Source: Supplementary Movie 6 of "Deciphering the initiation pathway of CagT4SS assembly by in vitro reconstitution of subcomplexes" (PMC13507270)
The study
The authors purify recombinant Helicobacter pylori proteins of the Cag type IV secretion system (CagX, CagM and part of CagY) from E. coli and examine how they interact in vitro, using cryo-EM, HDX-MS and high-speed atomic force microscopy (HS-AFM).

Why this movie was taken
To watch CagM and CagX in real time. There are no cells and no fluorescence. CagX (3.33 µM) was immobilised on APTES-treated mica, then wild-type CagM (142 nM) was added in buffer; a label in the movie refers to a CagX ring. Single panel; colour reports height (dark low, white high; bar from 0 to about 11 nm, its upper limit differs between frames). Horizontal streaks can come from line-by-line scanning. Imaging was intermittent (0.5 s per frame, one frame on, three off, so about 2 s between images) to reduce disturbance by the tip. The printed clock runs from 0 to 220 s. Scale bar 30 nm.

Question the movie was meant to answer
What happens on and around the CagX ring over time when CagM is present?

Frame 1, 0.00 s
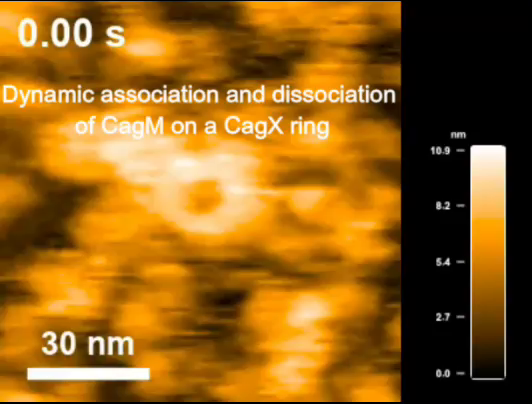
The system is a rebuilt fragment of the Cag type IV secretion system, the envelope-spanning machine *Helicobacter pylori* uses to deliver CagA into gastric epithelial cells. In the bacterium, CagX (a VirB9 relative) and CagM, which lacks an obvious counterpart in simpler systems, are both parts of the large outer-membrane core complex, together with CagY, CagT and Cag3. Here only CagX, held on mica, and CagM, added in solution, are present, so the experiment asks whether CagM binds a CagX ring stably or keeps arriving and leaving, without help from membrane or other subunits.

At the start, CagX has already formed what appears to be a closed ring, about 25 nm across around a lower centre of roughly 8 nm, so ring assembly itself is not being watched. The rim stands near the top of the height scale but is uneven: it is highest on one side, where tall material continues outward from the ring. That could be CagM already bound, or neighbouring CagX; height alone cannot identify the protein. Lower, irregular protein clusters crowd the surrounding surface, probably mostly adsorbed CagX. The thin streak beside the ring is one scan line and may not be a molecule. Binding and release can be judged only from later frames.

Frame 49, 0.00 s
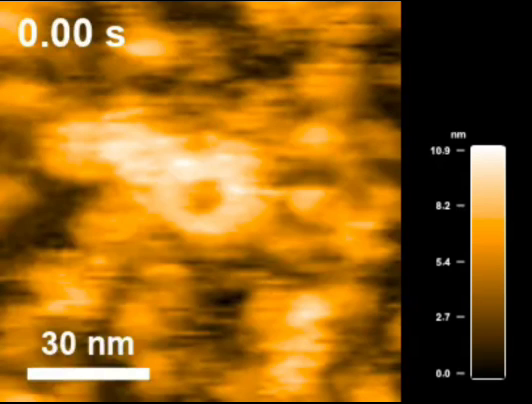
The CagX ring and the protein around it have not changed, because this is the same scan held at clock 0.00 s. It therefore says nothing yet about how long CagM stays bound.

With the caption gone, the tall material joined to one side of the ring can be seen in full: it runs outward for roughly 30 nm, more than the ring's own diameter, and stands about as high as the rim. That is probably too much protein for one CagM molecule. A cluster of CagM, a patch of unclosed CagX or a mixture of the two would fit better. A small, separate particle, also previously hidden, lies a short distance from the opposite side of the ring; it could be either protein. These structures are the starting state: material that later appears on or leaves the rim would be a candidate for CagM exchange, while parts that persist are more likely to be the immobilised CagX scaffold or stably bound CagM.

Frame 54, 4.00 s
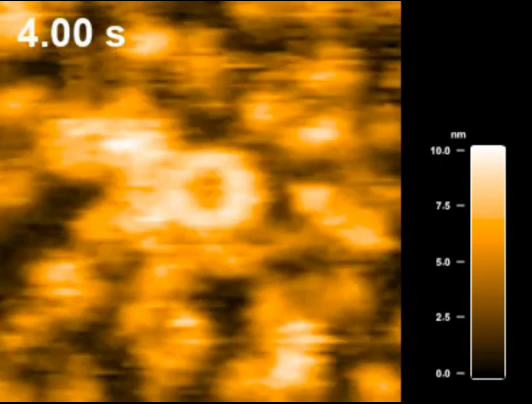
The CagX ring keeps its closed shape and central depression over these 4 s, while the protein around its rim rearranges. The tall material beside the arm's junction with the ring is gone by 2 s, leaving an even rim, and by 4 s the surface next to that part of the ring is low. Meanwhile, protein builds up on the neighbouring flank, first as a streaky patch at 2 s and then as a taller mass against the rim at 4 s, a gain larger than the small change in height scale explains. The streaks fit protein moving during the scan.

This pattern suggests a stable CagX scaffold with loosely held protein on its outside, probably CagM binding, leaving or sliding along the edge. Mobile CagX, or protein pushed by the tip, could look the same. The arm persists but changes outline, so it may be anchored yet flexible. The thin streak beside the ring has vanished, supporting a scan-line origin or a very brief contact.

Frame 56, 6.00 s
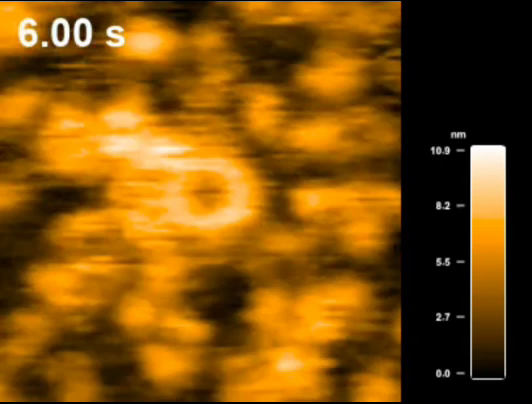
Protein comes back to the ring's edge beside the arm, a site that had emptied by 2 to 4 s, while the mass built up on the neighbouring flank loosens. The arm's tall crest now runs onto the rim there and ends in streaks. The flank has become a lower, streaky patch, fading more than the rim does under the slightly expanded height scale. The CagX ring itself stays closed, so turnover is again confined to its outer side.

Loss at one site alongside gain at the next could mean protein sliding around the rim, or separate release and binding; 2 s between images cannot distinguish them. Refilling of a vacated site fits weak, reversible CagM contacts, with CagM in solution or the arm as a possible supply, though a swinging CagX arm or tip-pushed protein remains possible. Isolated clusters away from the ring also change outline, so mobility alone does not prove ring-specific binding.

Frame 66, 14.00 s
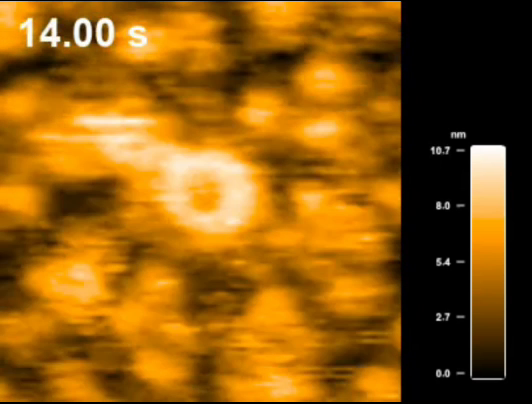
The CagX ring loses most of the loose protein on its outer flank and keeps its closed shape, while the arm stays attached. The flank patch is thin by 8 s and largely gone by 10 s, and that side is still mostly clear at 14 s. Its occupancy therefore lasted only a few seconds, as expected for weak, reversible CagM contacts, though tip removal or mobile CagX remains possible.

The arm's contact with the rim persists in every scan, so this is probably a longer-lived attachment than the flank's. Its crest shifts between scans, and by 14 s its far end breaks into long streaks while the part nearest the ring is smooth. That suggests an arm held at the ring and freer at its tip.

The rim looks taller and broader at 14 s, but the centre and some low background areas have risen too, so an offset or blunter tip could explain this without added CagM. A cluster away from the ring also goes from streaky to compact, so mobility is still not specific to the ring.

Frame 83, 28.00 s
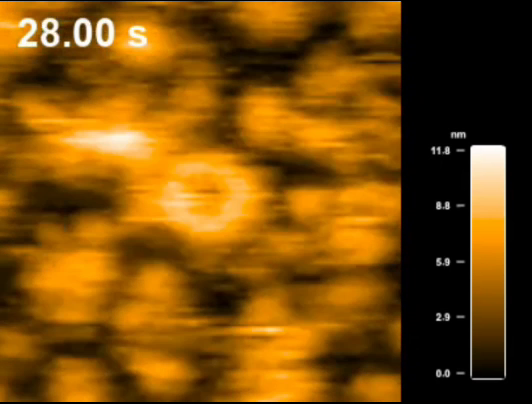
The arm loses its tall connection to the CagX ring, while the ring stays closed. The arm still reaches the rim at 16 s, narrows to a neck at 18 s and still touches at 24 s. From 26 to 28 s its crest has drawn into a separate elongated body, leaving only lower protein between it and the rim. My earlier suggestion of an arm firmly held at the ring is therefore weakened: this contact also appears reversible, lasting tens of seconds rather than a few. CagM unbinding from CagX would fit, as would a flexible CagX assembly folding back or tip-driven detachment.

The flank that had emptied gains streaky protein at 16 to 18 s and is mostly clear again by 20 s, a second visit to the same side lasting only a few seconds. A tall mass also comes and goes on the surface away from the ring, so such exchange is still not ring-specific.

The rim's narrower crest at 28 s partly reflects the expanded height scale; CagX loss is not evident.

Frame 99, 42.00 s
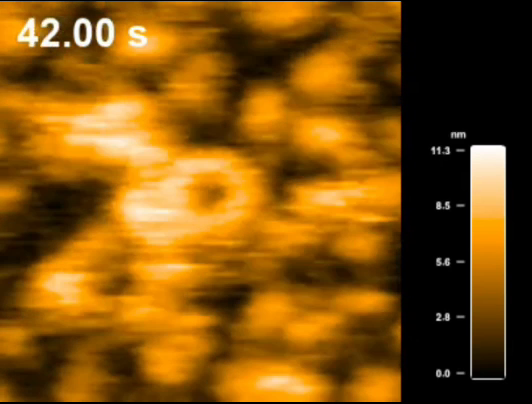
The CagX ring's outer flank fills again, and this time the protein stays. A mass begins to form there by 30 s, stands near the top of the scale by 32 to 36 s and is still present at 42 s. The scale limit at 36 s matches that at 28 s, so the gain is real. This visit lasts at least about 12 s, so my estimate of a few seconds does not hold for every binding event. The mass reaches roughly 10 nm beyond the rim's outer edge, so it is probably several proteins; CagM copies supporting one another, or additional CagX, could explain the longer stay.

The arm rejoins the rim by 30 to 32 s and remains connected, confirming that its contact is reversible. Both sites gain protein together, which argues against simple sliding from one to the other here. The opposite rim gains no comparable mass, so binding is one-sided, perhaps because nearby protein supplies or props up this flank. The mass's streaky, changing outline suggests it remains mobile, while the ring stays closed.

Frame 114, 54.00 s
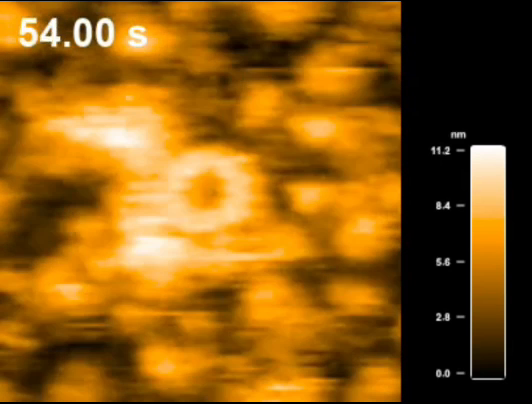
The protein on the CagX ring's outer flank stays but reorganises, so long occupancy here does not mean a fixed complex. It is compact against the rim at 46 s, then its tallest part shifts around the flank by 48 s and spreads into streaks at 50 to 52 s. By 54 s a tall mass sits just outside the rim, with lower streaky protein filling the space toward the arm. The flank has now been occupied for at least 24 s, probably by several CagM copies exchanging or sliding while some remain, though mobile CagX is possible.

A separate cluster about one ring diameter away stays tall until 50 s, then loses height at 52 s as the outer flank gains protein. It may have supplied that material, but 2 s gaps cannot show a transfer, and tip displacement could do the same.

The arm's tall crest again pulls back from the rim around 50 s, and intermediate-height protein bridges them at 54 s. The ring blurs at 50 s but is clearly closed by 52 s, so the disturbance was brief and the CagX scaffold survived it.

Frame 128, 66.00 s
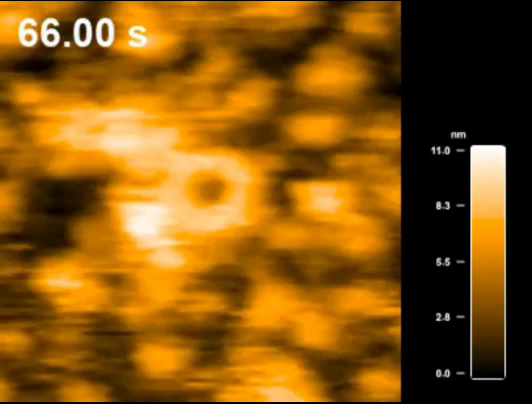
The protein on the CagX ring's outer flank is partly lost and then rebuilt without the site ever emptying, while the ring stays the lasting scaffold. At 56 to 58 s, irregular protein forms a continuous crescent from the arm around that flank. By 60 s it is concentrated beside the rim, and at 62 s it is about 0.7 nm lower, although the rim is no lower, so the loss is not the expanded height scale. A mass about 2 nm taller is back at 64 s and is compact at 66 s, with lower material separating it from the arm. Partial loss and refilling within about 2 s each fit some CagM copies leaving and rebinding while others stay, or a mobile cluster reshaping; tip-moved CagX remains possible.

The separate cluster regains height from 56 to 60 s while the flank is still occupied, so the one-way supply I suggested earlier has little support. Streaky protein on the ring's adjoining side clears by 66 s, suggesting weaker hold there. The ring is indistinct at 62 to 64 s but closed, with a clear centre, at 66 s, so its blurring was not disassembly.

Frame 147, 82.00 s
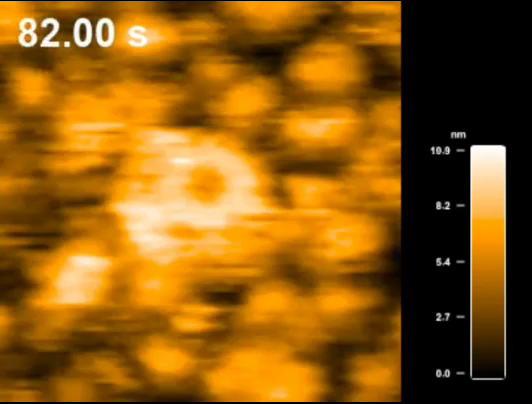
The arm, the longest-lasting structure beside the CagX ring, breaks up, while protein stays crowded on the ring's outer flank. The arm still runs onto the rim at 68 s, but by 70 s its tall crest is gone and only lower, patchy protein remains there. It is still low at 82 s, when the height scale nearly matches that at 66 s, so the loss is real. This weakens the idea that the arm was fixed CagX scaffold; a loosely held CagM-containing cluster now fits better, though tip removal remains possible.

By 76 s, tall protein forms a crescent from the arm's old junction around the flank, and by 82 s it extends beneath the adjoining rim, enclosing a small low pocket. Arm material may have been captured there, but protein from solution could also supply it. The pocket may be only a gap, not a second ring. The separate cluster also becomes tall again by 82 s, so this gain is not ring-specific.

The ring blurs at 72 s, then is again clearly closed by 76 s.

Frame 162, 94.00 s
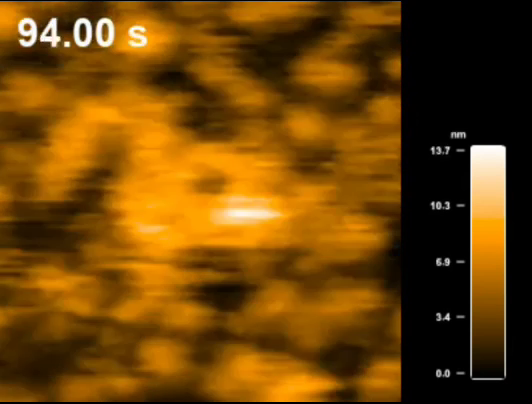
The CagX ring loses the crescent on its rim beside the old arm, regrows a lower arm there, and then gains a broad deposit on its bare far side. At 84 s the part of the crescent beside the old arm junction leaves, so that stretch of rim stands clear again, while a tall patch appears just outside it. From 88 to 90 s a curved band runs past the junction, and by 92 s its crest reaches the rim while the far end bends back around a low gap. The band reaches only about 8 nm, against 9 to 10 nm for the old arm, so the arm is only partly restored. A flexible assembly refolding, probably with CagM joining protein left on the surface, would fit, though mobile CagX remains possible.

The outer flank stays occupied but keeps changing shape. Its small pocket is gone by 86 s, supporting a temporary gap rather than a second ring. The separate cluster falls by 88 s, partly recovers at 90 s and is low again by 92 s, as expected for loosely held protein.

At 94 s the far side, nearly bare at 92 s, is covered in a single scan: protein there rises from about 1 to about 5 nm above its surroundings, with one streaky peak near 13 nm. A brief tip contact could exaggerate the peak, but not explain the broad gain. Filling that much rim within 2 s suggests a preformed CagM group landing, or mobile CagX.

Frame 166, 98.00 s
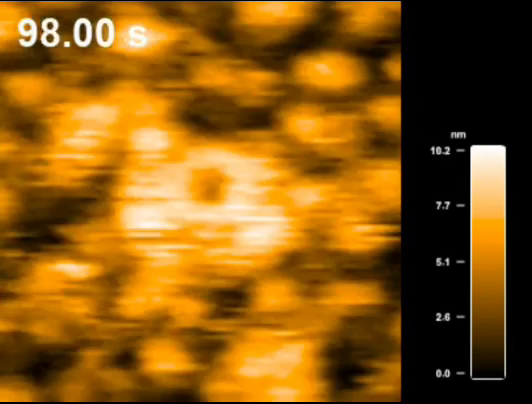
The CagX ring keeps the deposit on its far side, which now joins the protein on the arm-side flank, so binding is less one-sided than I described earlier. By 96 s the deposit is a broad, streaky mass, slightly taller than at 94 s and continuous with the flank's. By 98 s it resolves into two tall patches with lower, streaky protein between them. The peak's site remains covered, though lower at about 10 nm, which favours CagM or mobile CagX having landed there; a brief tip contact alone would not explain it, although it may have exaggerated the first height.

The arm still reaches the rim, but by 98 s its crest divides into a peak near the junction and a streaky far portion, fitting a loosely linked protein cluster. A cluster away from the ring also rises at 96 s and loses height by 98 s.

The ring is closed with a clear centre again, so its blurring was not disassembly. The overall brightening at 98 s mostly reflects the narrower height scale.

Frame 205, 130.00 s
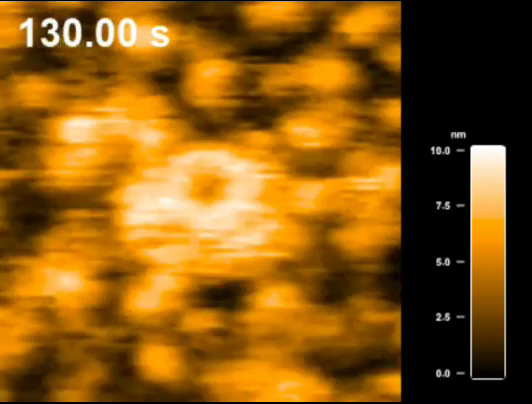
The CagX ring keeps its protein collar around more than half of its outer edge for the whole interval, while the protein within the collar keeps rearranging. The far-side part stays about 3 to 4 nm above its surroundings in every scan, so after its abrupt arrival it holds a plateau for over 30 s and does not build up gradually. Within it, the two patches of 98 s become uneven by 102 s, when the side away from the arm is lower; by 108 s they are linked by a crescent, and at 118 to 124 s a nearly continuous mass fills that half. By 130 s its outer edge has loosened slightly into lower streaks at the same height scale as 124 s, while protein against the rim stays tall. This may mean that CagM is held best next to CagX, with outer copies attached more weakly, perhaps through other CagM; mobile CagX or tip disturbance remains possible.

A long, steady stay of a whole sector suggests that linked CagM copies hold one another in place, each exchanging or moving without the group leaving.

The arm stays lower than the collar and its crest shifts from scan to scan, reaching the rim again by 118 to 124 s and separating into peaks by 130 s. A nearby cluster also rises and falls, so turnover is still not ring-specific. The ring blurs at 112 s but is clearly closed by 118 s.

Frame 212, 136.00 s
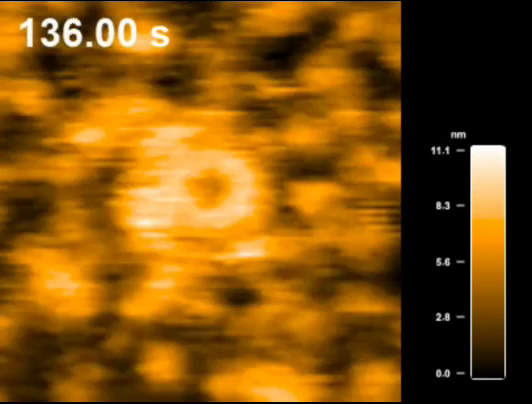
The CagX ring sheds much of its protein collar on the side away from the arm, so the half-collar proves as temporary as the smaller deposits before it. That side is still covered at 134 s, where the rim and collar are streaky. By 136 s the rim there is smooth and clearly outlined, lower ground borders part of it, and one tall streaky patch remains just outside. The loss exceeds what the slightly expanded height scale explains. Since protein went from against the rim while an outer patch stayed, my suggestion that CagM is held best next to CagX is weakened.

The flank nearer the arm keeps its protein, and more gathers beside the arm's junction by 136 s while the arm's far part lowers. This fits CagM rebinding or arm material shifting inward, though tip displacement or mobile CagX remains possible. Two clusters away from the ring also lose height by 136 s, so loss is not ring-specific.

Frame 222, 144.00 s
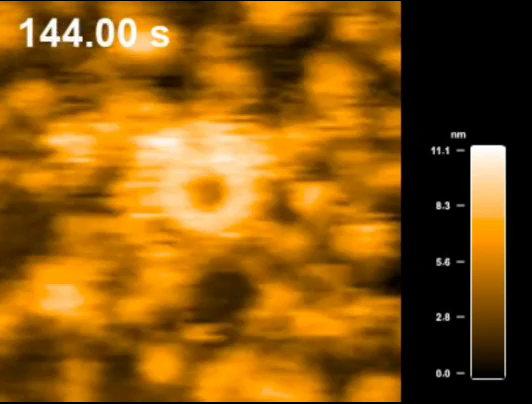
The protein around the CagX ring changes sites again, leaving the flank it held longest and building up on the arm side and the adjoining rim, while the ring stays closed. The last of the far-side collar, including the patch just outside the rim, has gone by 140 s, so that whole deposit cleared within about 4 to 6 s after a stay of about 40 s. At 140 s two tall masses sit on the flank together, one beside the arm's junction and one nearer the side that shed its collar. By 142 s the first is lower and the second juts outward from the rim. By 144 s the second has gone, leaving low streaks, and a broad tall cap covers the rim from the junction onward. The height scale matches 136 s, so both loss and gain are real.

Because both masses were present at once, a single cluster sliding around the rim does not explain the whole sequence. Several CagM groups binding and leaving separately would fit, though short slides, mobile CagX or tip displacement remain possible. The outward shift before the loss may show protein detaching.

The arm's crest also fades at 140 s and returns by 142 s. A separate cluster rises and then falls, so turnover is still not ring-specific.

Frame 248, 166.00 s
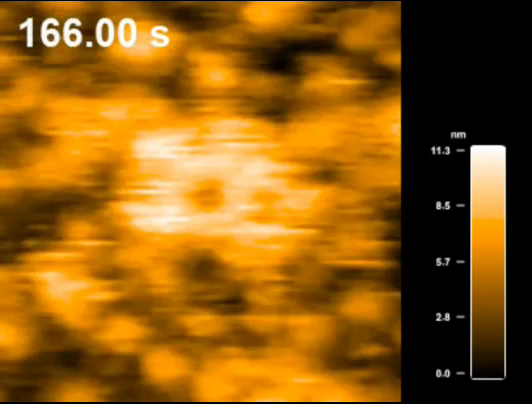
The CagX ring gathers protein on the side facing a small particle that lies opposite the arm-side flank, and along its top edge next to the arm, which had been bare for most of the movie, so binding can occur around much of the rim. The cap thins by 148 s, leaving a tall patch at the arm's junction, while the long-occupied flank refills and stays filled. Streaks return to the top edge at 152 s. The side facing the particle, clear since 136 s, is still clear then, but by 154 s a streaky mass reaches from the rim toward the particle, which loses its separate outline. Protein there rises from about 1 to about 4 nm above its surroundings within 2 s and remains through 166 s, at the same height scale as 152 s, so this gain is real.

Such rapid filling, like the far-side deposit at 94 s, suggests that a preformed group of CagM attached, or that the particle joined protein arriving from solution; mobile CagX or tip displacement remains possible. Staying at least 12 s, the deposit may be held by several weak contacts, although its outline keeps changing. The edge between this deposit and the long-occupied flank stays bare.

At 166 s, the new mass encloses a shallow pocket beside the rim. It could be a temporary gap like the earlier one, and does not establish a second ring. The CagX ring's own centre stays open, though blurring, perhaps partly from the tip, softens its rim.

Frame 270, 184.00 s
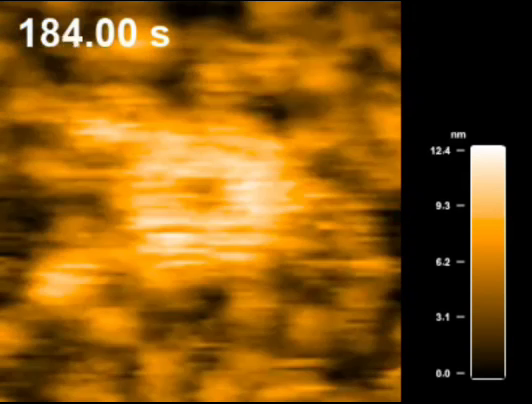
The CagX ring ends this interval with protein around nearly its whole outer edge, after the deposits on different sides turn over at different times. The side facing the separate tall cluster thins from 168 s and is mostly clear at 174 to 180 s. At 182 s that side and the neighbouring edge, bare since about 140 s, fill together in a single scan, rising to nearly 5 nm above their surroundings despite the expanded height scale, and streaky protein still covers them at 184 s. This is another abrupt gain of a whole sector, as expected if linked CagM arrives as a group. The separate cluster keeps its height throughout, so it is not an obvious source.

The side that filled at 154 s stays occupied, so it has held protein for about 30 s, but its mass splits into patches at 172 s and becomes broad and tall again by 174 s. This fits many weak CagM contacts, with copies exchanging or rearranging while others hold the site; mobile CagX or tip displacement remains possible.

The shallow pocket largely fills by 168 s, while another appears on a different flank at 172 s and is smaller at 178 s, supporting temporary gaps in a loose collar. The CagX centre becomes shallow at 174 s but is clear by 178 to 180 s, so its similar blurring at 184 s does not show ring disassembly or a filled channel.

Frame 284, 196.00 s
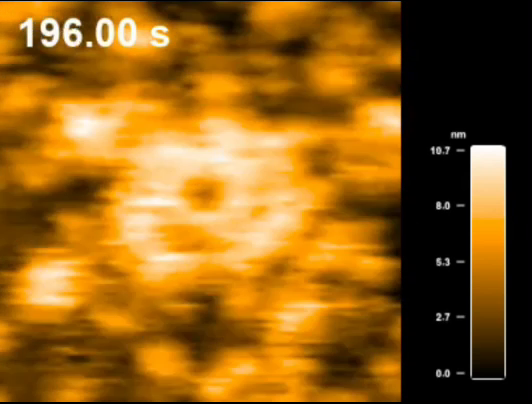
The CagX ring keeps a collar around nearly its whole outer edge for this 12 s, so near-complete coverage can last longer than a single scan, although the protein within it keeps rearranging. The centre is clear again by 186 s, so the blurring at 184 s was not disassembly or channel filling.

On the side facing the separate tall cluster, protein is lower at 188 s, gathers into a tall mass at 190 to 194 s, then flattens by 196 s. The height scale narrows at 196 s, so that loss is real. The cluster itself stays throughout and is therefore not an obvious one-way source.

A low gap recurs between the rim and this deposit, and another opens on the neighbouring flank from 192 s. The collar is probably a loose mesh of CagM touching CagX at scattered points, with some copies bridging through each other; mobile CagX or tip disturbance remains possible. The arm's crest separates from the rim by 188 to 190 s and remains a distinct peak at 196 s, joined only by lower protein.

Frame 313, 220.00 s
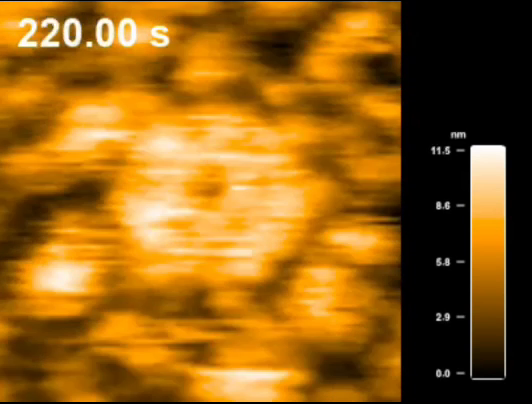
The CagX ring keeps a collar around most or all of its outer edge to the end, nearly 40 s after it closed around the ring, while protein within it still comes and goes. Facing the separate tall cluster, the collar rises at 200 to 204 s despite an expanding height scale, falls by 208 s although the scale narrows, rises at 212 s, thins at 216 s and is tall again at 220 s. At 214 to 218 s about a quarter of the edge is thinner, so the near-complete coverage itself dips and recovers. This repeated filling fits CagM exchanging or rearranging at a site that never fully empties; mobile CagX or tip disturbance remains possible.

The centre, shallow at 200 to 204 s, is clear at 208 to 216 s, so the ring persists and its renewed blurring at 220 s need not mean filling.

With its collar, the assembly is about 45 nm wide, against about 25 nm for the bare ring. That is close to the roughly 42 nm native outer-membrane cap (PMC11024343), allowing for tip broadening, but its shifting, uneven outline shows no ordered outer layer. Over 220 s, CagX probably acts as a lasting platform gathering CagM through weak contacts. Regular packing may need partners: complexes purified from bacteria keep an ordered cap only with CagX, CagY, CagM and CagT, while Cag3 is not required (PMC11024343).

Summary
CagX and CagM are parts of the Cag secretion system's outer-membrane core complex. Here CagX alone, held on mica, presents a ring about 25 nm across, and CagM is supplied in solution. The closed ring is present at 0 s, so its assembly is not seen, and it persists to 220 s despite passing blurs. Protein on its outer side keeps changing. An arm of tall protein touches the rim at 0 s, has separated by 26 to 28 s, rejoins by 30 to 32 s and breaks up at 70 s; a lower band partly restores it by 92 s. One flank fills and empties within seconds before 28 s, then stays occupied from 30 s for over 100 s. Whole sectors of the edge then change abruptly: the far side fills within one 2 s step at 94 s, holds for about 40 s and clears between 136 and 140 s; another side fills at 154 s and stays; the remaining edge fills at 182 s, completing a shifting collar that lasts, with partial thinning, to the end. CagX probably acts as a lasting platform that gathers CagM, often in groups, through weak, reversible contacts, though some of the moving protein may be CagX.

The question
The movie answers this partly. It clearly shows protein repeatedly joining and leaving the outside of a lasting CagX ring: the rim is nearly bare at 28 s, one side is crowded at 82 s, the occupied sites have changed by 144 s, and a near-complete collar is present at 220 s. This agrees with the movie's caption, which calls it CagM association and dissociation. Height alone does not distinguish CagM from mobile CagX, but companion movies of the study support CagM: a ring given wild-type CagM wears a shifting collar about 40 nm wide, while one given the CagM DEK mutant stays near 30 nm, without a comparable broad collar. A companion CagX-only ring has no collar, but is followed for only about 7 s of continuous scanning, so it is a weak control. Turnover also occurs away from the ring, and tip disturbance and 2 s gaps prevent reliable binding rates.

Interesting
1. Coverage grows from one-sided to nearly complete by abrupt sector-sized gains, with long stays between them. CagM may arrive as preformed chains, or a first copy may recruit others within 2 s. A companion movie of CagM alone shows it forming filaments on the same kind of surface, which also makes CagM a good candidate for the arm. Confidence is moderate for the steps, low for the cause, with one ring shown. Faster imaging, several CagM concentrations and self-contact mutants would test it.

2. Large deposits reach about 10 nm beyond the rim and enclose temporary gaps, such as the pocket at 82 s. Outer CagM may attach through other CagM. Confidence is moderate for multi-protein clusters, low for their composition. Labelled CagM, or mass measurements of CagM in solution, could test this.

3. The final assembly is about 45 nm wide, near the native cap's approximately 42 nm (PMC11024343), yet it is disordered and its centre remains visible. CagX may set where CagM gathers, while other subunits, probably CagY and CagT, lock its arrangement. Confidence is low, since the tip broadens widths. Adding CagY and CagT and measuring order and turnover would test it.

4. The ring survives 220 s, whereas the companion CagX-only ring opens within about 5 s. CagM may brace it, but the gentler intermittent scanning here could be the whole reason. Confidence is low; scanning both in the same mode would test it.

